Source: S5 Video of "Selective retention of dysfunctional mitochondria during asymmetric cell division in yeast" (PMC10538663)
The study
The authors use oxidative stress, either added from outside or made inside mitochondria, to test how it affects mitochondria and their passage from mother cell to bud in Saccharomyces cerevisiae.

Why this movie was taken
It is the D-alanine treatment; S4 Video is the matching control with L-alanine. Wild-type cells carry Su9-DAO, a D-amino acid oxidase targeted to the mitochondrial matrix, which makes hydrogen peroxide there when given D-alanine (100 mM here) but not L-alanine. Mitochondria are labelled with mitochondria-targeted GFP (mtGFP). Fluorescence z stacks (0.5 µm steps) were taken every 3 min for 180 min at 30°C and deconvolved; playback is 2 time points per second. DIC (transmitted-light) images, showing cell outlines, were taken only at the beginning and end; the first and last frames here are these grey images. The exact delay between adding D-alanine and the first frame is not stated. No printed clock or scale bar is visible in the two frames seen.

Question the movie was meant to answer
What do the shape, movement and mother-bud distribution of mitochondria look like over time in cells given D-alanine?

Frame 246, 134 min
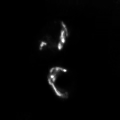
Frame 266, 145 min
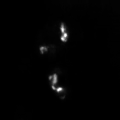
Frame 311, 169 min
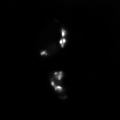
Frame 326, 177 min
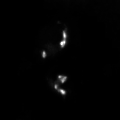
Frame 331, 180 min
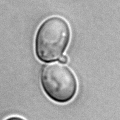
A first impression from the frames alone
A thin tubule reaches toward the future bud site, then withdraws. Seen: a dim strand leaves the mother's bright paired knobs at 147 min, persists to about 156-159 min and is a short stub by 162 min. It ended close to where the small bud is present at 180 min. A fainter strand toward the neck side appeared at 120 min and was gone by 123 min. Inference: this may be early Myo2-driven capture of mitochondria during site selection, followed by slippage or adaptor loss. Its low matrix signal against the bright knobs suggests a thin tubule drawn from a network that did not follow.

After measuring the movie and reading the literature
A faint mitochondrial thread appears, then shortens
In the one oxidatively stressed yeast mother cell filmed, a faint mitochondrial thread lay near the old bud neck for about 12 minutes and then shortened; where it pointed and how it moved give no good support for the idea that the future bud site caught and lost it, but the deciding markers were not imaged.

The deciding tests are missing: no motor, adaptor, actin or bud-site marker, no DIC between start and end, and one wild-type cell per amino acid. What follows is one strand in one mother cell.

The strand is real. Its path is empty at 144 min; at 147 min a dim line about 10 px long runs from the mother's bright knobs toward the old neck. It is there in five of five time points to 159 min and a short, brighter stub at 162-168 min. Signal below the knobs does not fall; it rises by about half, so the strand probably shortened rather than broke off, although adjusted images cannot prove it. It is dim but not measurably thinner than earlier bright tubules.

The proposed meaning is not supported. The tip ends 3-6 px from the base of the bud seen at 180 min. But the distal strand aims away from the bud and misses its centre by 6-7 px in five of five time points, and by 10 px at 120 min. Bright tubules ended at the same place at 69-93 min. Haploid yeast bud beside the previous neck, so a tubule near the old neck will look bud-directed afterwards. Tip and core also moved together (r = 0.98, five points), unlike the left fragment, which is not expected of a captured tip. Dim ends also appear at the far poles of mother and daughter.

Some measurements go the other way. The strand appeared within 3 min. The stubs at 138 and 162-177 min aim close to the bud (miss 0-3 px), and the cell's taper partly sets direction. The core moved about 6-7 px toward the neck at 171-180 min. That contradicts 'a network that did not follow', but could itself be bud-directed. It had earlier moved away, from y 39 to 31 at 135-150 min, so a stretched tether is possible. Local shifts of 1-3 px remain, and bud position was read by eye.

No similar strand was seen in the five other movies, mostly sampled. In the L-alanine movie one extension enters a bud and stays, and one mother tubule extends with no bud by the end. In S9 a healthy strand points away from the end that later buds.

The paper states that directed movement stops 2-3 h after D-alanine and, in the passages and Figs 2 and 3 I read, does not mention a strand. Tubule retrieval and branch extension in yeast are published. Seen: a dim branch that shortens. Untested: its cause. I judge ordinary remodelling most likely (about 60%) and interest low.

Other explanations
1. Myo2/Mmr1 capture at the bud site, then slippage (first reader), about 17%. For: abrupt start, tip 3-6 px from the later bud base, stub alignment, later shift of the core toward the neck; actin and Myo2 polarity are intact in the paper's endpoint data. Against: distal heading misses in 5 of 5 time points, tip not pinned, same site used at 69-93 min; the paper reports loss of focal Mmr1 under this stress. Haploid cells bud beside the old neck, so one cell cannot separate 'toward the old neck' from 'toward the new bud'.
2. Tether left as the bulk moves away, about 15%. For: core y 39.2 at 135 min to 30.7 at 150 min, strand spans the vacated region. Against: nothing visible at 141 or 144 min; a fixed tether should not move with the core.
3. Existing strand becoming visible through focus, background reduction or display scaling, about 8%. For: dim strand, adjusted images. Against: projected z stacks; comparably faint haze is visible at 144 min.

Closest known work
Nearest: PMC10998583 (opened, passages): thin tubules drawn from rounded mammalian mitochondria either divide or retract to the body. Same: body-and-tail shape, extension then retrieval. Differs: mammalian cells, microtubule motors.
PMC10703421 (opened, passages): in yeast the largest mitochondrion extrudes its longest branch into the bud (over 90% of events); before that, cortical motion is mainly diffusive. Same: branch extension in yeast. Differs: productive, different stress.
PMC10538663 (opened): source; Mmr1 foci and directed movement lost under matrix H2O2.
PMC5766657 (opened, passages): review of anterograde and retrograde movement, tethers and axial budding.
PMC4742906, PMC10783438 (opened, passages): anchorage and membrane compartments; event not found there.
PMC9010424, PMC9173699: search abstracts only.
Left as new: only the single example, a dim branch that shortens in a matrix-H2O2-stressed yeast mother.

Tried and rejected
Dim-ridge detector: hit blurred edges of bright tubules, and the dim-to-bright ratio did not separate D-alanine (1.0-2.7) from L-alanine (1.0-3.3), so it gives no treatment difference. DIC phase correlation on the neighbouring cell gave an implausible 12 px shift; discarded, so registration between fluorescence and final DIC rests on overlay by eye. Phase-correlation script failed, replaced by template matching; its core-plus-strand window is dominated by the bright core, so it does not test the strand independently. Lowest-tip measure jumped between fragments; replaced by ridge tracing. Splices, repeats and whole-frame drift (0-1 px at 144-171 min) rejected as the cause.

